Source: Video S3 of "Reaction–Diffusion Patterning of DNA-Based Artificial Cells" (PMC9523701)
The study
The authors build membraneless artificial cells, with no living cells involved. Cholesterol-bearing DNA junctions self-assemble into roughly spherical porous condensates, 10–40 µm across. Each junction carries a "base" strand, a binding site spread uniformly through the condensate. They study how free "patterning" DNA strands of different lengths interact with these sites.

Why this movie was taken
It is the two-strand case, in a large field with many condensates. Condensates start with no patterning strand bound and are exposed to both strands together, in excess over binding sites. Red is p1 (16 nt, Alexa 594); green is p8 (40 nt, Alexa 488). The two compete for overlapping domains on the base strand. No stop strand is listed for this movie. Excess strand in solution is too dilute to be seen. Single confocal view, both channels overlaid; the clock runs from 2 min 5 s to 52 min 55 s, 77 frames, about 40 s apart if evenly spaced. Scale bar 20 µm.

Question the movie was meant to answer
Where in the condensates is each strand's signal found, how does this change over time, and does it differ between condensates?

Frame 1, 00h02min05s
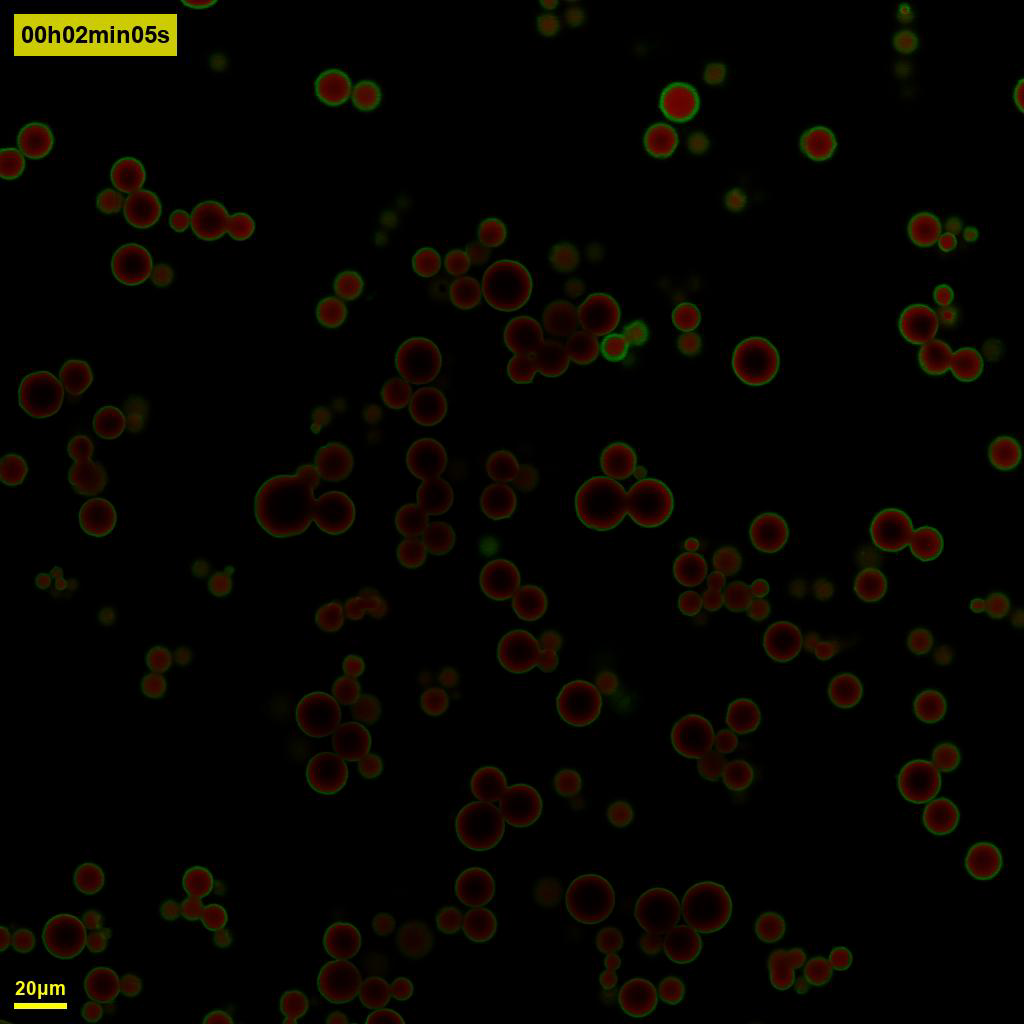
These condensates are membraneless artificial cells: cholesterol-bearing DNA junctions held together, probably by hydrophobic contacts between the cholesterols, into a porous network. Every junction carries a base strand, so binding sites fill the whole volume. A patterning strand must diffuse in through the pores, but free sites capture it on the way, so its signal should advance inward as a front. Here p1 (16 nt) and p8 (40 nt) compete for overlapping base domains. The short strand should move faster, while the long one probably binds more stably and could displace p1 by strand exchange. The movie tests whether that contest creates concentric compartments.

At 2 min 5 s both strands are already invading and have separated. p8 occupies only a thin shell at the surface, whereas p1 fills a broad zone beneath it. Larger condensates keep dark cores, which p1 has yet to load, while many small ones are filled with p1, as expected from shorter diffusion paths. Where condensates touch or have partly fused, the p8 shell is weak or missing at the junction, consistent with supply from the surrounding solution. Shell brightness varies, and a few small condensates are p8-rich, perhaps through uneven local supply. Blurred condensates showing both signals are probably cut near their caps, so they cannot show radial order.

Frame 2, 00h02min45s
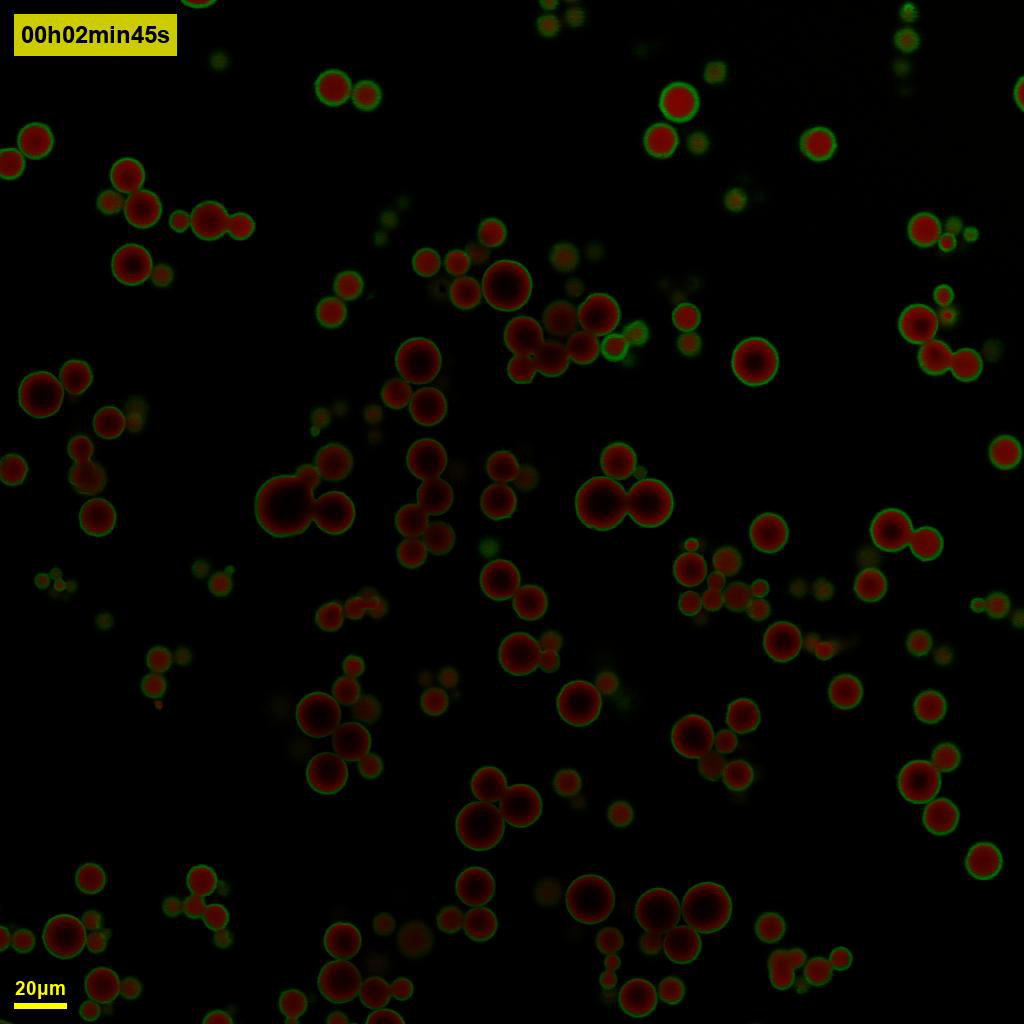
Both strands keep loading over these 40 s. p1 gains throughout, not only at its inner edge: in condensates wider than 10 µm its signal rises by about a third just under the surface and nearly doubles at the centre. The outer sites were therefore far from full, and p1 loads as a broad gradient rather than as a sharp, saturating front. The dark cores of large condensates shrink as a result. p8 gains mostly in place: its shell becomes brighter and slightly thicker but stays at the surface. Because p1 is still rising at the rim in almost every condensate, p8 is probably binding mainly free sites so far. In the same study's movie of a single Alexa 488 strand, with no p1 present, that strand also starts as a thin shell, so capture on entry may be enough to hold p8 near the surface.

Supply appears to matter too. Isolated condensates and those at the edges of groups gain clearer p8 shells than crowded ones, perhaps because neighbours deplete the strand locally. Both strands also run ahead on one side of the field, so uneven delivery from solution probably contributes. The neck between partly fused condensates still lacks a p8 layer and carries p1, as expected if p8 enters only from exposed surface.

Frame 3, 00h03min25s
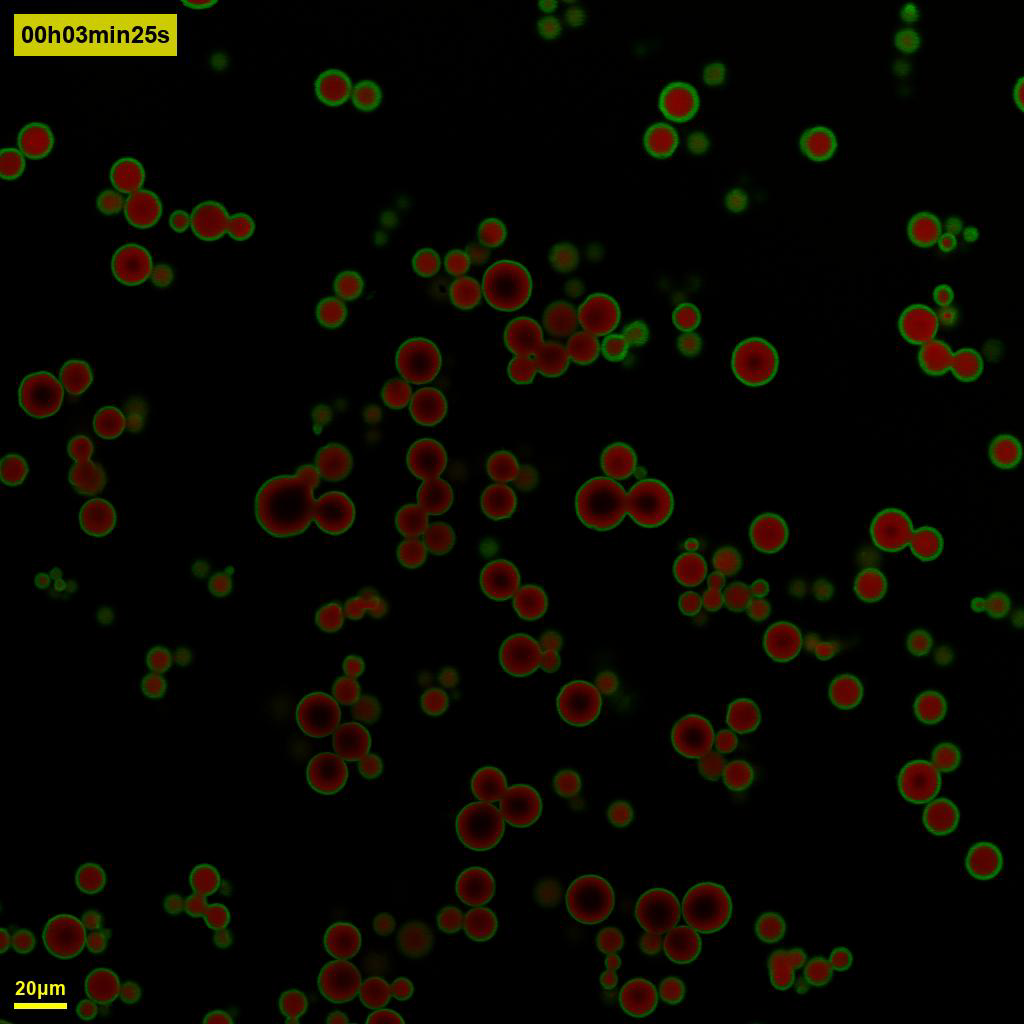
P8 is now starting to take territory from p1 at the rim, but only where supply is best, while p1 is still loading the centres. In the well-exposed condensates on the leading side of the field, about three quarters now lose p1 just under the surface as their p8 shell thickens inward. Because p1 falls where it had been rising 40 s earlier, it is probably being displaced from sites it already held. In about four fifths of the other condensates the same outer zone is still holding or gaining p1, so free sites remain there and exchange has hardly begun.

Further in, p1 keeps binding free sites. The large isolated condensate right of centre has lost most of its dark core, whereas the big fused pair and the largest condensates keep theirs, as expected from longer diffusion paths. Any p1 released at the rim could also rebind deeper, but this is a guess.

Condensates in crowded central groups still have thin shells. Local depletion by neighbours could cause this, as could the supply gradient across the field. The fused neck remains free of a p8 layer.

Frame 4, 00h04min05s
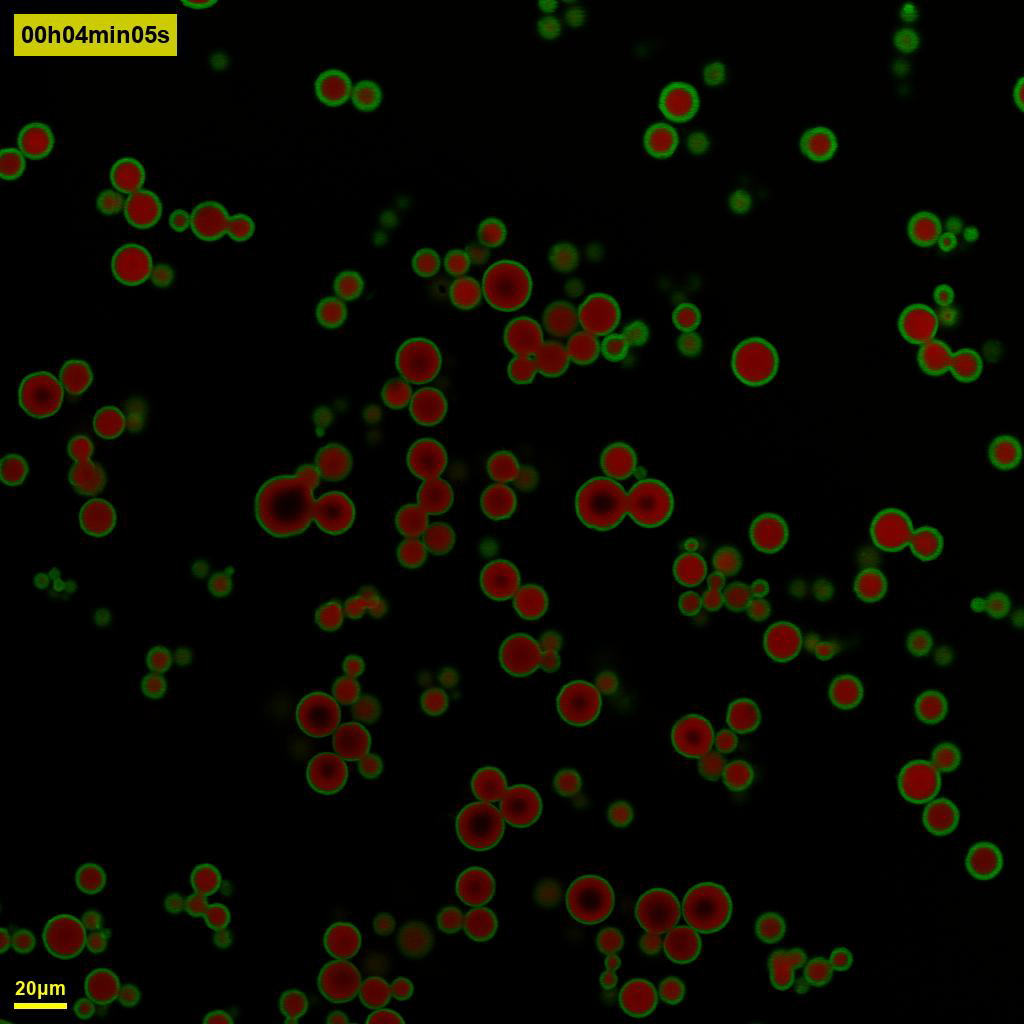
P1 is completing its first pass through most condensates: it has now reached the centres of many mid-sized ones, and the large isolated condensate right of centre is almost evenly loaded. Core closure follows size. In the fused pair, the smaller lobe has nearly filled while the larger keeps a dark centre, and the biggest condensate, in the cluster left of centre, still has the widest unloaded core. As the p1 gradients from all sides meet, fewer free sites remain per micrometre, which probably helps the last part fill quickly.

The two strands differ in form. p1 fades gradually into the core, suggesting that it moves deeper before being captured, or binds and releases repeatedly. p8 ends more abruptly. That sharpness need not come from exchange with p1: in the same study's single-strand movie, an Alexa 488 strand entering empty condensates also keeps a sharp inner edge, so strong capture during slow entry could explain it.

p8 thickens only slightly over these 40 s, yet p1 now falls just under the surface in nearly half of the larger condensates and in all of the best-supplied ones, so exchange is spreading across the field. Shells in the central groups are becoming clearer but remain thinner than those on the leading side, so the supply lag persists. The fused neck still carries p1.

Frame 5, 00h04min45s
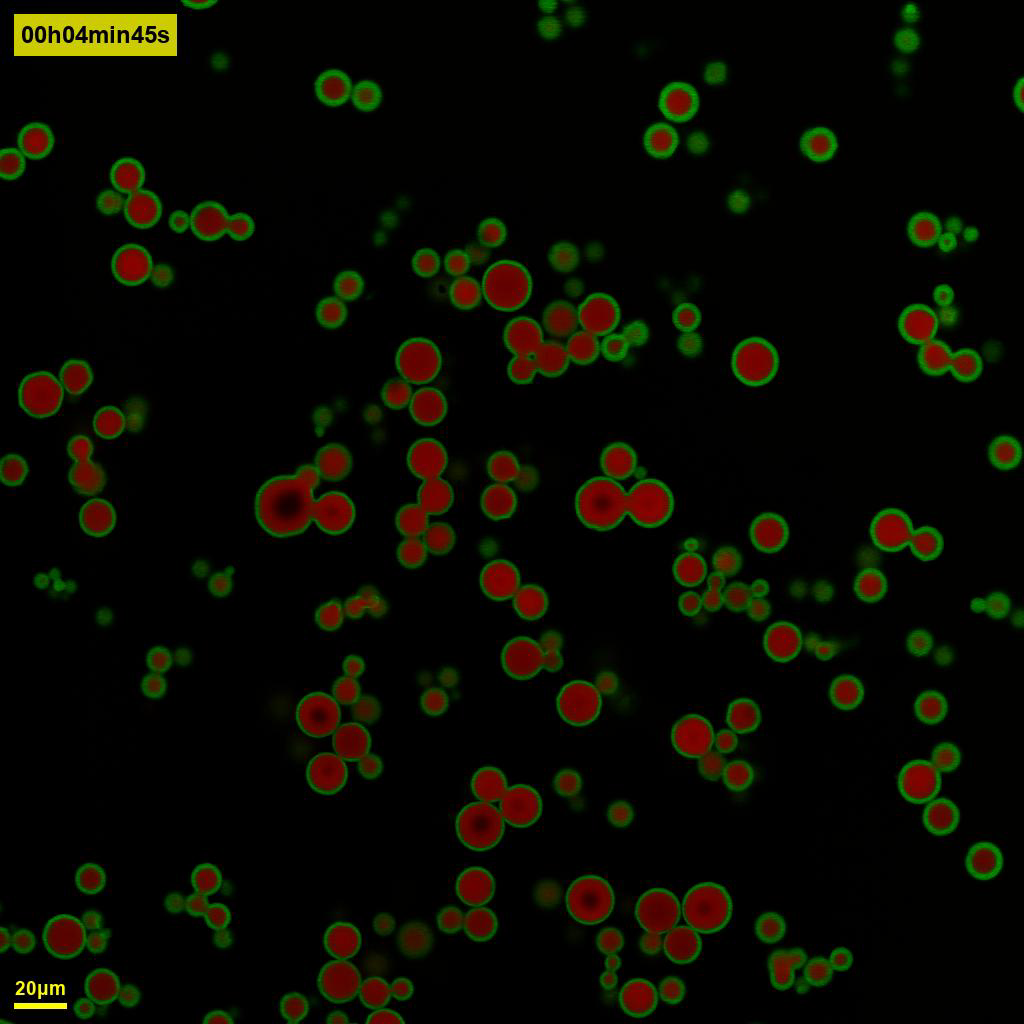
P1 is now finishing its inward loading, even in large condensates. Most of those with dark centres 40 s ago are evenly filled, including the smaller lobe of the fused pair, while the larger lobe keeps only a small dim spot. This rapid closure supports the idea that the last part fills faster as fewer free sites remain. The flat p1 signal left behind suggests near-saturation of evenly distributed base strands. Only the biggest condensates still have unloaded centres, the widest in the cluster left of centre.

The contest is therefore changing character. With few free sites left, p8 can advance mainly by displacing p1, and p1 now falls just under the surface in more than three quarters of the larger condensates. Having to displace p1 need not be what slows p8. In the same study's single-strand movie, an Alexa 488 strand entering empty condensates also creeps inward from a thin shell over many minutes, so passage through the pores with capture on the way may set the pace. The p8 shell thickens modestly here, most clearly in well-exposed condensates, where the p1 core shrinks. A similar shell depth claims a larger share of a small condensate, so these should lose p1 first. Crowded central groups still lag, and the fused neck remains p1-rich.

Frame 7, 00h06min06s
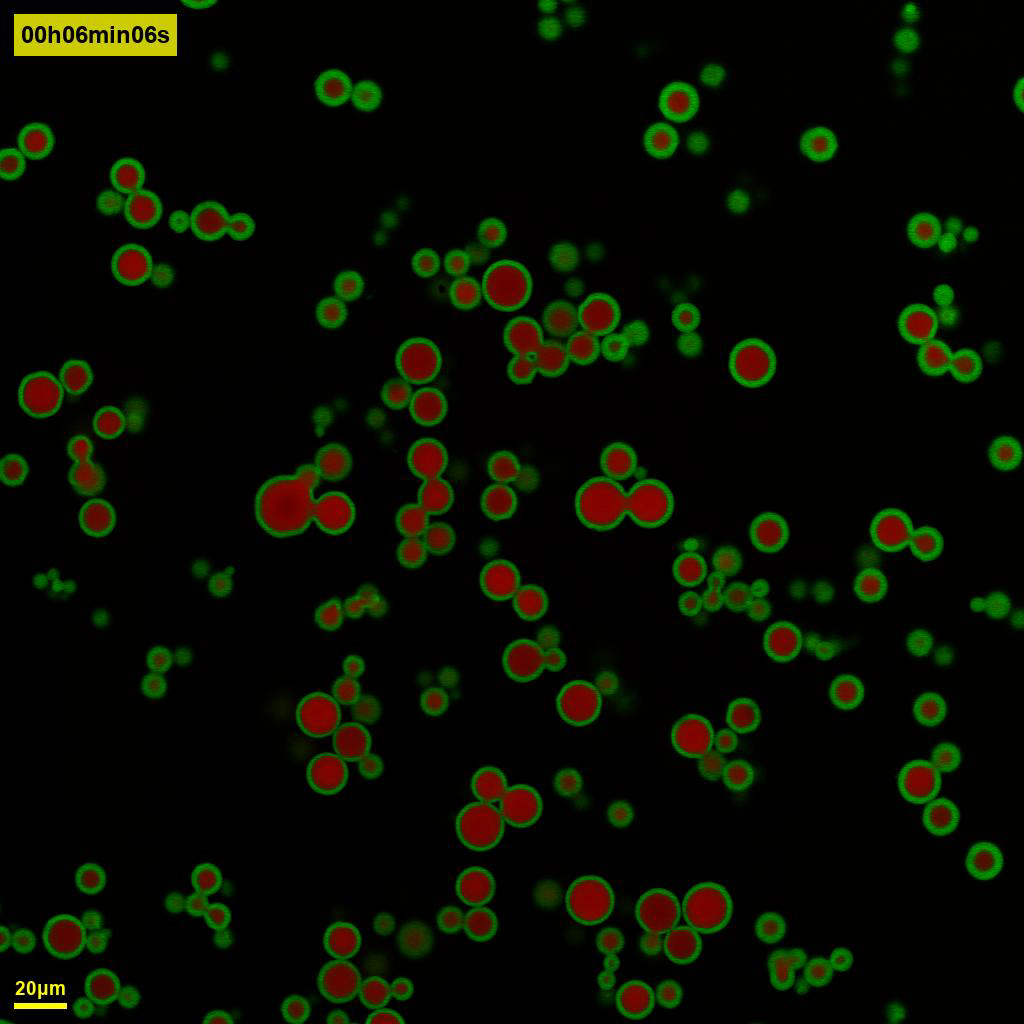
P1's first pass is now essentially over, so from here p8 can gain ground almost only by exchange. The fused pair and most other large condensates lost their last dark centres within the first 40 s. The biggest one, in the cluster left of centre, took until now and keeps only a faint dimness. Since p1 reached every core without p8 stalling it, their different rates, rather than blocked access, probably set the early layering.

p8 shells thicken inward across the whole field, and p1 now falls just under the surface in practically every condensate, including the crowded central groups. Whatever limits supply there, perhaps local depletion or a gradient across the field, delays p8 rather than excluding it. In the best-supplied condensates, p1 cores shrink to small central patches, and several of the smallest condensates show almost only p8, as predicted for small radii. Large condensates still hold wide p1 cores.

p8 follows the outer contour of the fused pair, but p1 remains continuous through the neck, which supports entry only from exposed surfaces.

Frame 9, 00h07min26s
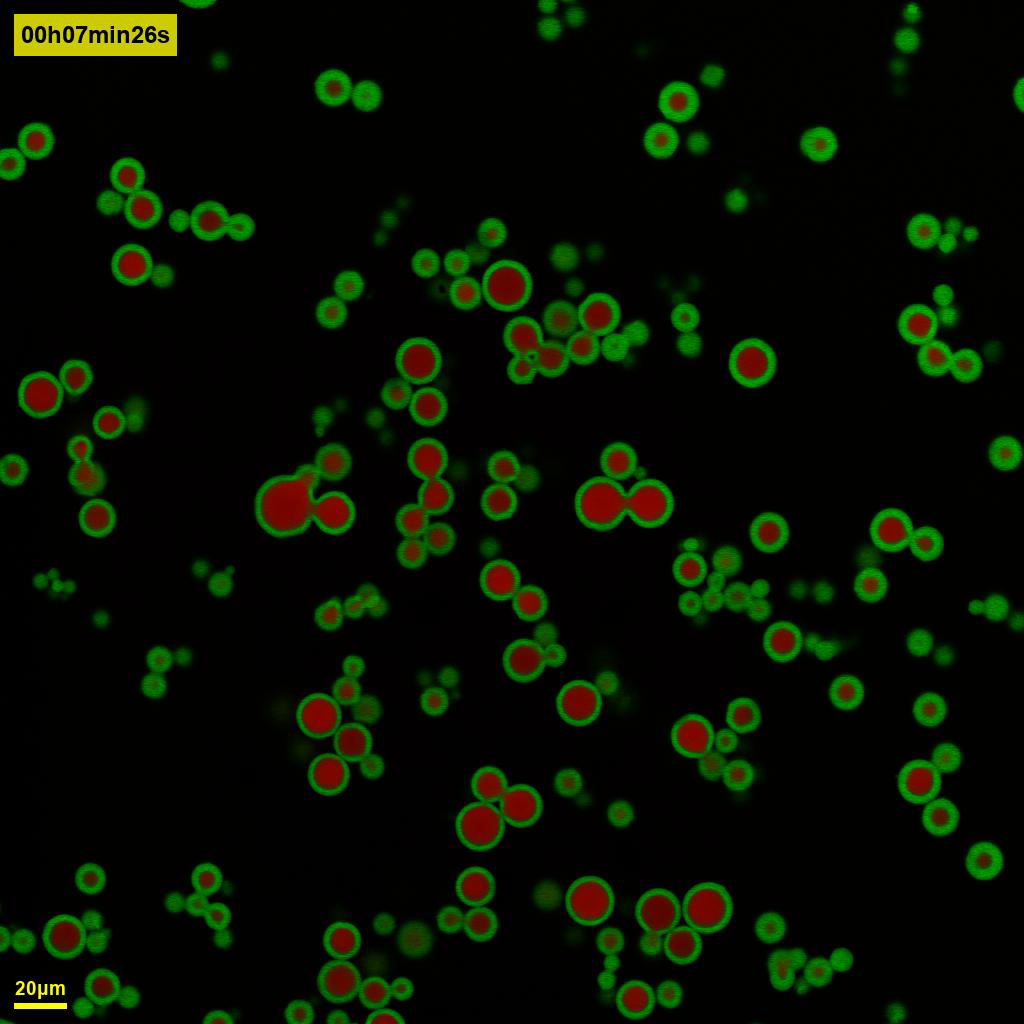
P8 is now converting condensates from the outside in, displacing p1 at a moving boundary. Over these 80 s the shells thicken steadily across the field and the p1 cores contract, while the condensates keep their size. In large condensates the remaining core stays fairly evenly loaded, so p1 is being lost mainly at the front rather than unbinding throughout. With the inner sites near saturation, displaced p1 can no longer rebind deeper in quantity, as I guessed earlier. It probably leaves through the p8 shell into solution, where it is too dilute to see.

Size increasingly sets the stage reached. Several small condensates have lost nearly all visible p1, and those at the upper right keep only small cores, while large ones hold broad p1 cores. The biggest condensate, left of centre, has lost its last central dimness, completing p1's first pass.

In the fused pair, p8 encroaches on the neck from both exposed sides, narrowing the p1 bridge without yet cutting it.

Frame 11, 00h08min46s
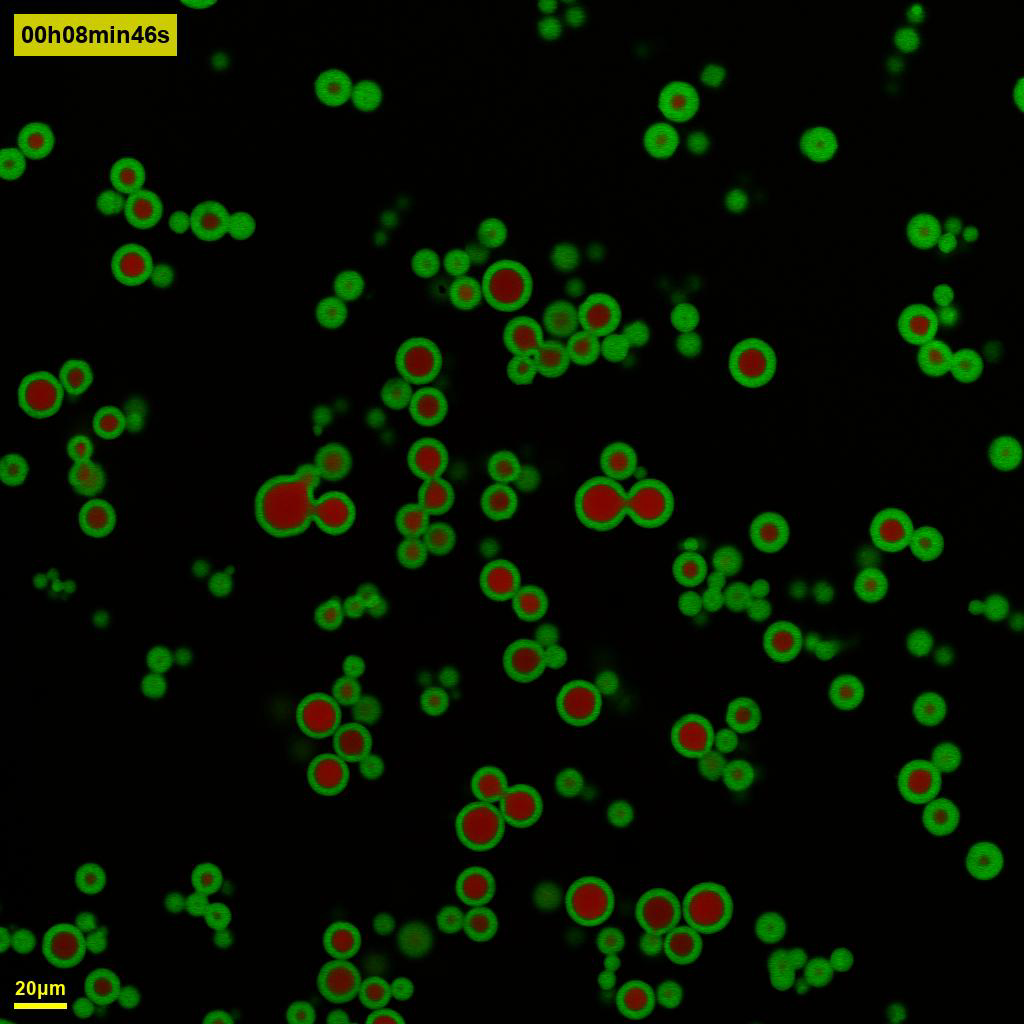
P8 keeps displacing p1 from the outside in, and small condensates are now finishing this takeover. Over these 80 s, several that still held a p1 spot, including members of the upper-central group and the small partners joined to larger neighbours, become almost wholly p8. Large condensates gain only a slightly thicker shell and keep broad p1 cores. A similar front depth therefore produces very different compositions, because a small sphere has little volume left to convert and its front converges on few remaining sites.

The last p1 patches fade as well as shrink, with p8 signal mixed into them. The exchange boundary is probably a zone of finite width, which blurs once the core is no wider than that zone.

In the fused pair, p8 pinches the p1 bridge to a thin, dim link. In the vertical chain nearby, the p1 cores still taper toward their shared neck, where p8 can arrive only from the sides. This again favours entry from exposed surface.

